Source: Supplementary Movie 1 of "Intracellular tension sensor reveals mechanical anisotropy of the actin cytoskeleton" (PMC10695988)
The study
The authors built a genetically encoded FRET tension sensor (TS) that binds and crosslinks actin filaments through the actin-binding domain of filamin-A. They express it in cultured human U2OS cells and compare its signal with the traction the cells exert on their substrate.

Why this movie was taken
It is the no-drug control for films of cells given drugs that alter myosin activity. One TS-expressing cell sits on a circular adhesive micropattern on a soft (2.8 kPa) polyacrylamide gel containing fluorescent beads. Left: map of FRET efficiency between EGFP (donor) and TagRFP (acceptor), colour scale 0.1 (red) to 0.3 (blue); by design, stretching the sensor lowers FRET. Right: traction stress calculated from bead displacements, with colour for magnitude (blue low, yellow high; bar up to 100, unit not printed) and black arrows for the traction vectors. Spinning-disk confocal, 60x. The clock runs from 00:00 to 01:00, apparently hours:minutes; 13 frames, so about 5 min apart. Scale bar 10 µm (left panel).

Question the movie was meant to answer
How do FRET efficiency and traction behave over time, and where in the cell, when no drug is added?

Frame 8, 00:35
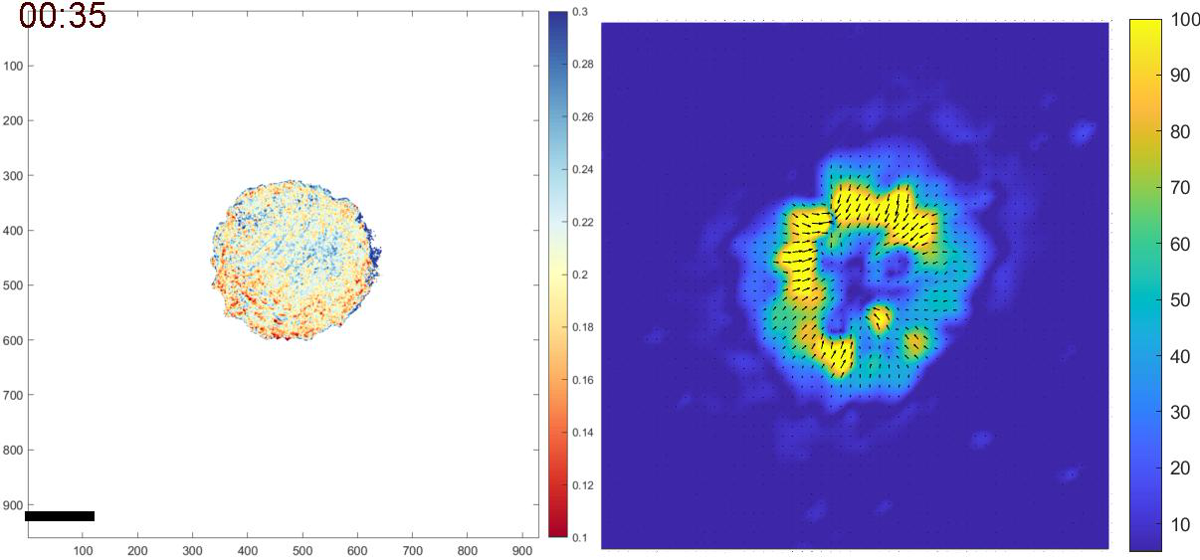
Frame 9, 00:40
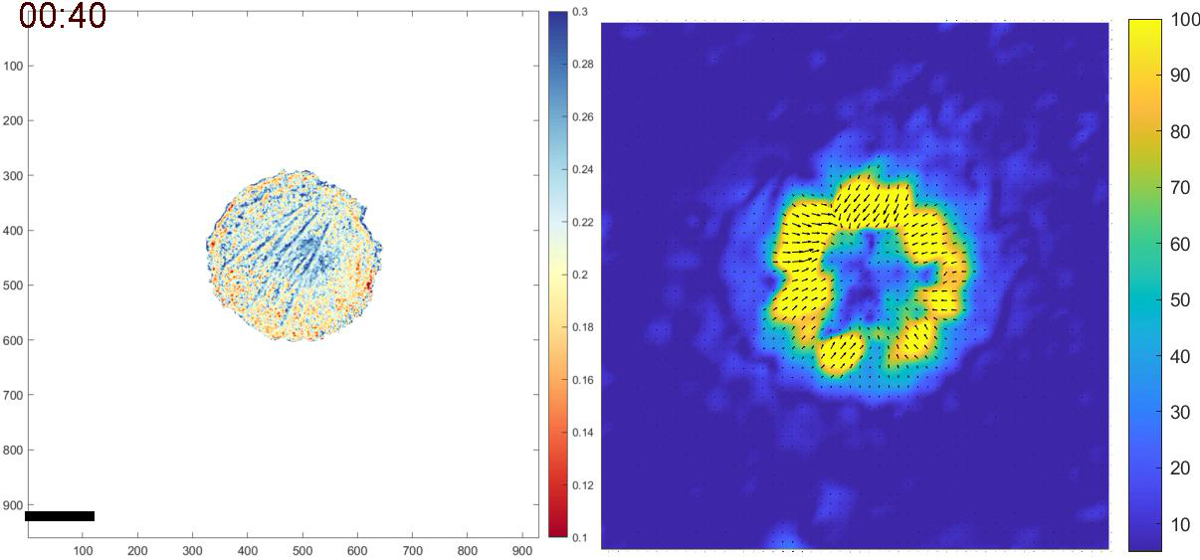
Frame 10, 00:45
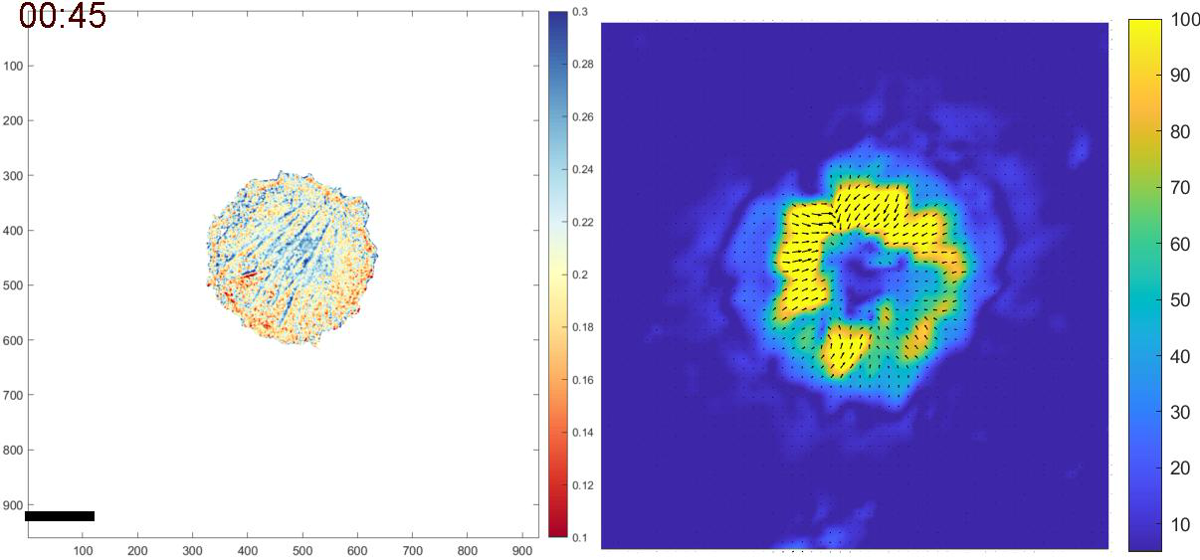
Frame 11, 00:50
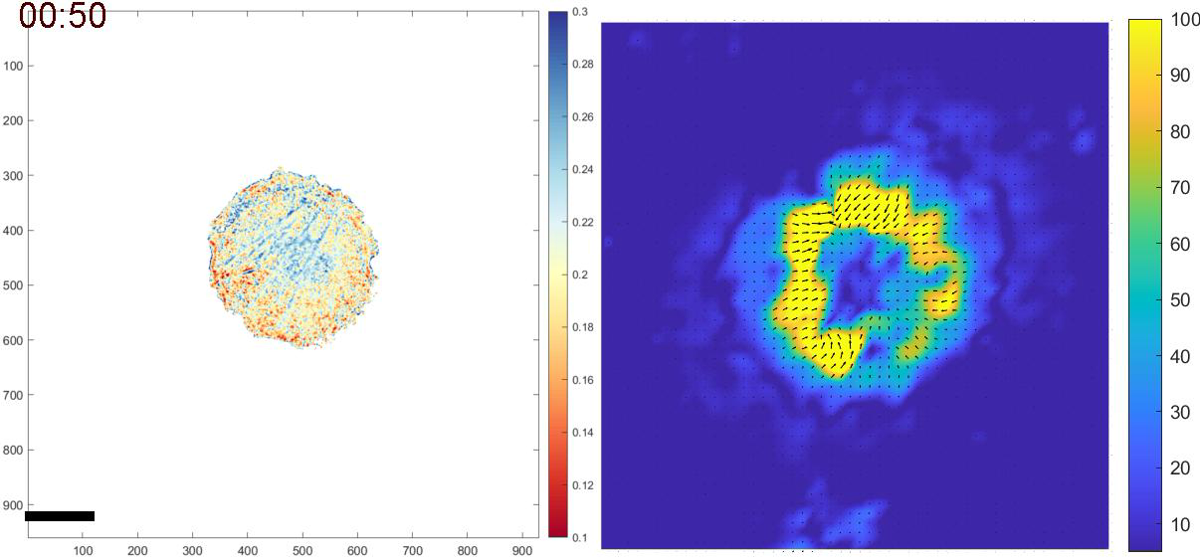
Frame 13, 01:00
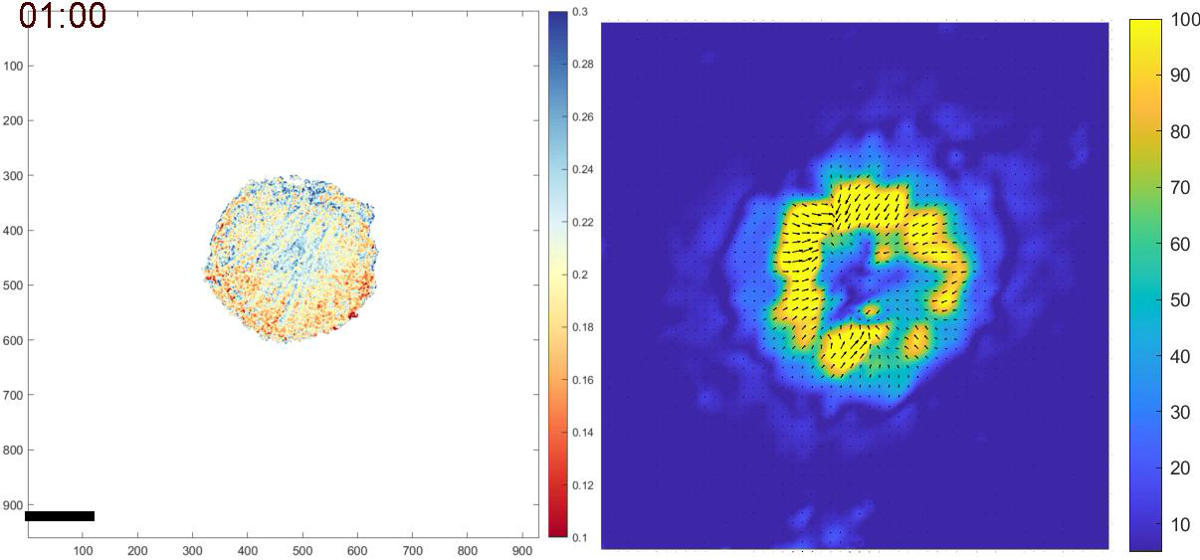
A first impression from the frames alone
The traction record restarts at 00:45 while the FRET record continues. Frames 10, 11, 12 and 13 show the traction maps of frames 1, 2, 3 and 4, down to the background texture and arrow pattern, while the FRET maps beside them are new. A living cell cannot reproduce every vector and the noise outside it, so only nine independent traction maps exist (00:00-00:40). A steady no-drug traction trace over the full hour, or a FRET-traction correlation using these frames, would be partly built on repeats. The likely cause is a shorter traction series looping during movie assembly (inference). It is not biology, but it decides what the control can show.

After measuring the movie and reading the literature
Control movie's force maps repeat after 45 minutes
In the one no-drug control movie, the last four of 13 force maps are exact copies of the first four while the tension-sensor maps beside them are new; the paper's own plotted force curve does not repeat this way, so this looks like an assembly error in the movie rather than biology.

The movie is the no-drug control: a U2OS cell held on a disc should keep its internal actin tension (FRET) and its pull on the gel (traction) roughly constant, so that changes in the drug films can be credited to myosin.

What was not tested comes first. The source matrices, bead images and assembly script were not available, so the cause of what follows is inferred.

The observation is exact. In this one movie, 4 of 13 traction panels (00:45-01:00) are identical in every pixel to those at 00:00-00:15, arrows and background included; no other pair is close. All differing pixels lie in the FRET panel or clock, which rules out repetition of whole frames. A living cell and a bead field cannot return to the same values, noise included. Neither of the two other movies repeats a traction panel. The movie holds nine traction maps, not thirteen.

The concern drawn from it is only partly borne out. Supplementary Fig. 8a plots the no-drug cell. FRET read through the movie's colour bar follows the published points at 5-65 min in 13 of 13 frames, r = 0.998, so movie and plot show the same FRET series to the end. The plotted traction has 28 points and no nine-point repeat; no run of four points is copied at any lag to better than 1.3 Pa, whereas a spliced control gives zero. The published 'constant' trace is thus very unlikely to contain the loop. Whether pooled statistics do could not be checked. The text cites both Fig. 8 and this video for constancy; the video's last four traction panels do not support it.

The best explanation is a nine-frame traction stack wrapped when joined to a thirteen-frame FRET stack.

One result speaks against a tidy account. The nine maps could not be placed on the published traction trace (best r about 0.7, within chance). The maps clip at 100 and the averaging region is unknown. The same read-out works on Movie 3's dim post-drug frames (r = 0.97) but poorly on its clipped pre-drug frames (0.55), so this does not show a mismatch. It does mean the movie should not be used for frame-by-frame comparison of FRET and traction. In the nine valid frames the two are not significantly correlated (r = 0.60, p = 0.09).

Figs. 2 and 3, Supplementary Figs. 8 and 10, the legends and the searched review file do not mention the repeat, and no correction was found. This is a presentation error without biological interest; anyone reusing the movie should drop the traction panels after 00:40.

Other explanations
(1) The cell returned to the same traction state. Excluded: arrows and background noise are identical to the pixel; ~0. (2) Codec or decoder repetition. Against: FRET and clock change in the same frames and the repeats come nine frames later; ~0.01. (3) The traction analysis re-read bead images 1-4 for 00:45-01:00 and fed published numbers. Against: no copied run in the 8a trace. Not excluded for pooled statistics, which could not be checked; ~0.05. (4) The nine maps come from another time window or cell than the FRET. Cannot tell: best fit to 8a is r = 0.71 at 15 min, within chance (95% of shuffled best fits reach 0.84); other measures reach 0.78 at other offsets. The test is weak on clipped maps: in Movie 3 the same read-out matches Fig. 2d at r = 0.97 over 8 dim post-drug frames but only 0.55 over 7 clipped pre-drug frames.

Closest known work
PMC10695988 (source, opened): same experiment; claims constancy and plots a trace without the repeat; does not report the repeat. PMC12082318 (commentary, opened by searched passages): nothing on the video. PMC12505991 (image-duplication screening; seen in search only, not opened): the general kind of problem, not this paper or a movie loop. A search for a correction found none in PMC. What is left as new is only the note that these four panels are copies.

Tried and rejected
Looked for a nine-point repeat, and for any copied run of four, in the published traction trace: none. Tried to place the nine traction maps on that trace with about 20 measures at all offsets: nothing clear of chance. FRET against traction within the movie: r = 0.60, p = 0.09 for nine independent frames; 0.42, p = 0.30 without frame 9; 0.38, p = 0.20 for all 13. The sign is opposite to the sensor's design but not significant, and one cell. Stage shift: maps stay registered within about 2 px. Traction read-out control: Movie 3 post-drug r = 0.97, pre-drug 0.55; the Movie 2 read-out used a wrong colour-bar column and is discarded.

